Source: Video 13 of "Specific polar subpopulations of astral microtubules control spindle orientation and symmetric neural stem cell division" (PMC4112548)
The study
The authors image dividing progenitors in the developing mouse neocortex and ask how the mitotic spindle is oriented, what part astral microtubules play, and how this relates to the type of division.

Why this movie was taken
It belongs to a set comparing apical progenitors (which divide at the ventricular surface) in solvent (DMSO) or in 30 pM nocodazole, a microtubule polymerisation inhibitor used here at a very low dose, added 2 h before imaging. This is a nocodazole example. The tissue is a living coronal slice of dorsolateral telencephalon from an E14.5 Tis21::GFP mouse; the progenitor of interest was classed as neurogenic because it is GFP-positive. Single greyscale panel, apparently only the DNA channel (vital dye Hoechst 33342); the chromosome plate is used to report spindle orientation. Confocal imaging, 6 frames, 3 min apart, 15 min in total. No clock, scale bar or labels; the paper's figures draw the ventricular surface as horizontal.

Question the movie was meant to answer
How is the chromosome plate of this progenitor oriented relative to the ventricular surface during mitosis, and does that orientation change over time?

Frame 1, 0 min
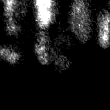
Apical progenitors of the mouse neocortex span the ventricular zone, moving their nuclei between basal positions and the ventricle during the cell cycle and normally dividing at the apical surface. Hoechst marks their DNA. Here the radially elongated nuclei end at a signal-free region that is probably the ventricular lumen, so the apical surface should run along their lower limit.

In mitosis, chromosomes align on a plate perpendicular to the spindle axis. A plate perpendicular to the ventricular surface therefore means a spindle parallel to it, which tends to share the thin apical membrane and junctional belt between the daughters. Astral microtubules link spindle poles to the cortex, where in other systems LGN, NuMA and dynein pull on them. Nocodazole at 30 pM is meant to perturb this link while sparing the spindle itself; the test is whether the plate still holds its orientation in a neurogenic, Tis21::GFP-positive cell.

At this moment the mitotic cell cannot be named with confidence. The DNA closest to the ventricle is a faint, patchy mass with no readable axis, in the position expected of a dividing progenitor but perhaps only grazed by the optical section. Beside it, a slender apicobasal nucleus has the outline of a plate seen edge-on, though its spotted, moderate signal also fits interphase. The much brighter DNA just basal to that nucleus may be condensed chromatin or a brightly stained interphase nucleus. One frame cannot show rotation.

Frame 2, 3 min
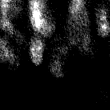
The progenitor nearest the ventricle has probably aligned its chromosomes on a plate that stands steeply to the apical surface, which would lay its spindle almost parallel to it. Its DNA, faint and without a clear axis at 0 min, now forms a slender apicobasal mass nearly three times as long as wide, leaning about 15° from perpendicular. A dim basal part continues into a brighter apical part that ends closer to the lumen than any neighbour. The signal is still weak, so the plate may be only partly in the optical section, and two faint nuclei lying end to end would look similar. No chromosome segregation has occurred.

The slender neighbour beside it now looks like interphase: a fuller oval with several bright foci, probably chromocentres, the clustered pericentromeric heterochromatin typical of mouse nuclei. The much brighter DNA basal to that oval is too far from the ventricle for a typical apical division, and a dimmer nucleus now shows beside it. Several nuclei changed outline together, so tissue drift or a shift of focal plane is part of the change. With no readable plate at 0 min, no rotation can be measured yet.

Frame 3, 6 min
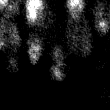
The most apical progenitor is now best read as being in metaphase, with its plate edge-on and perpendicular to the ventricular surface, so its spindle should lie parallel to that surface. Its DNA has brightened about twofold at its peak and forms one continuous rod, roughly 3.5 times as long as wide, within a few degrees of the apicobasal axis. The rod has a dim basal lobe and a brighter apical one; only the core of the apical lobe leans, so it should not be taken for the tilt of the whole plate. Untreated and solvent-treated progenitors in the same series show plates with this two-lobed form and size. Two nuclei stacked end to end remain possible.

No anaphase is visible. The plate has gone from about 15° off perpendicular to upright, a small turn that the faint outline at 3 min makes uncertain. Better focus explains at least part of the brightening.

The spotted interphase oval beside it stayed nearly in place, while the very bright basal nucleus drew back from it. That nucleus is cut off by the field, so migration and a changed optical section cannot be told apart.

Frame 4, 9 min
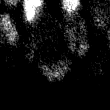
The progenitor's plate has probably swung from upright to nearly parallel to the ventricular surface, which would turn its spindle toward the apicobasal axis. The rod of 6 min is gone, and in its place lies a broad, shallow V whose long axis is only about 5-15° from the surface, almost as long as the rod but wider. If it is the same plate, it turned some 75° in 3 min. Its extra width suggests that it is also bent or partly face-on, with chromosomes lying out of the section. In solvent-treated neurogenic progenitors a plate can turn from edge-on to a face-on ring within 90 s, so turning this fast does not require nocodazole. The arms remain joined, so anaphase is not established.

The optical section has moved as well, because the neighbouring spotted oval has nearly disappeared, and an intact nucleus does not lose its DNA that fast. A shift in depth alone would not lay an upright flat plate on its side, but it could replace it with another nucleus or two overlapping ones. Rotation is therefore the favoured reading, not a proven one.

Farther basally, a diffuse nuclear region shows two dim apicobasal strips, which fit adjacent interphase nuclei better than separating chromatids.

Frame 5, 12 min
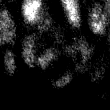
The most apical progenitor has probably entered anaphase, dividing obliquely. Two short DNA bars lie nearly parallel, one toward the lumen and one more basal, separated by a DNA-free gap. They are tilted about 30-40° to the presumed surface, and the line joining them runs at about 50° to it, almost at right angles to the bars, as when a spindle draws sister chromatids apart after cohesin cleavage. Their midpoint falls where the V-shaped mass sat at 9 min. Bars of this size, about as far apart, also appear in solvent-treated progenitors in anaphase.

The chromosomes therefore did not separate along the orientation seen at 6 min, when the plate stood upright. The spindle has apparently tipped by about 50° since then, and its tilt at 9 min may have been steeper still.

The spotted oval has returned almost where it stood at 6 min, so the loss at 9 min was a passing change of optical section. Such shifts could have brought two unrelated nuclei into view, and the apical bar is dimmer than the basal one, probably because it is only partly in the section. The dim basal strips did not separate further.

If cleavage follows this axis, the daughters might inherit the apical membrane unequally, but no membrane is labelled. One treated cell cannot show that nocodazole caused the tilt: an untreated neurogenic progenitor in the same series also separates its chromosomes obliquely.

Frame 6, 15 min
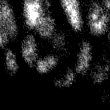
The two DNA sets of the presumed dividing progenitor have stopped separating, as expected if anaphase has ended and the cell is in telophase. The basal set has moved toward the ventricle while the apical one has stayed at much the same height, so the gap is similar or slightly narrower. The line joining them has flattened from about 50° to about 35° to the surface. The interphase nuclei immediately beside the cell held still, and the bright basal nuclei shifted apically only about half as far as the basal set, so simple tissue drift does not account for all of it. A late reorientation of the daughters is possible; a changed optical section through the two sets remains the main alternative.

The basal set is now thicker and bilobed, and the apical one bent, uneven and still dimmer. Early decondensation would fit; so would two neighbouring interphase nuclei, which remain possible because other nuclei also appeared or sharpened.

My best reading is an oblique division after the plate tipped away from upright between 6 and 12 min, with the V at 9 min as the weakest link. Without membrane, the cleavage plane and apical inheritance stay unknown, and one treated cell cannot show nocodazole's effect.

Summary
Apical progenitors of the mouse neocortex divide at the ventricle, and the spindle axis helps determine whether daughters share the apical membrane. Astral microtubules couple the spindle to the cortex. Low-dose nocodazole was meant to weaken that coupling without stopping mitosis.

The progenitor followed is the most apical one. Its DNA was faint and shapeless at 0 min, a slender, steep mass at 3 min, and at 6 min a continuous rod perpendicular to the surface, the form and size of an edge-on metaphase plate in other cells of this series. At 9 min a broad, shallow V lay almost parallel to the surface in its place. By 12 min two near-parallel DNA bars flanked a DNA-free gap, best explained by anaphase, so sister chromatids probably separated between 9 and 12 min. At 15 min the sets were bulkier and no farther apart, consistent with telophase.

The spotted oval and the very bright DNA basal to it were probably not dividing. The oval vanished at 9 min and returned at 12 min, so the optical section moved temporarily and limits the tracking.

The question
Yes in outline, with one weak link. The plate was about 75° to the presumed surface at 3 min and about 90° at 6 min, so the spindle then lay roughly parallel to the surface. The V at 9 min lay within about 15° of the surface. At 12 min both DNA sets were tilted 30-40°, and the axis joining them ran at about 50°; at 15 min it was about 35°. The division is therefore oblique.

If these are one cell, its plate tipped by tens of degrees between 6 and 9 min, and anaphase followed an axis about 50° from the one implied at 6 min. The faint early signal, the ambiguous V and the shift in section keep the angles approximate.

I cannot attribute this to nocodazole. In the same series, an untreated neurogenic progenitor also separated its chromosomes obliquely, at nearly 40° to the presumed surface. A solvent-treated neurogenic one turned its plate from edge-on to face-on in 90 s. Two solvent-treated proliferating progenitors divided within about 10° of the surface. Only many cells could separate drug from division type.

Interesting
1. The V-shaped DNA at 9 min could be a tipped plate that is bent or partly face-on, or a weakened spindle with unaligned chromosomes. In brain organoid progenitors and iPSCs, Hedgehog activation increased spindle rotation, and it reduced the number and length of astral microtubules (PMC12179144), so a loosely tethered spindle is plausible. Low confidence: two overlapping nuclei would look similar. Z-stacks every 30 s with labelled histone and kinetochores would separate these.

2. The axis between the DNA sets flattened by about 15° from 12 to 15 min, with the basal set moving apically more than its measured neighbours. Late anchoring or a push from neighbours could partly correct an oblique division. Mouse epidermal progenitors correct oblique anaphases in telophase (PMC6959978); whether these progenitors do so is a guess. Low to moderate confidence, because the section may have changed. Membrane and junction labels with z-stacks would test it, as would following apical contact in the daughters.

3. Very bright DNA persists basally in two nuclei, the second already saturated by 6 min. Its apical tip comes closer to the ventricle from 9 to 15 min, while the first stays nearly in place. The second could be a G2 nucleus with doubled DNA migrating apically before mitosis, but dying cells, stronger Hoechst uptake or a changing optical section also fit. I am confident of the brightness but not its cause. Cell-cycle reporters, cleaved caspase-3 staining and longer tracking would distinguish them.

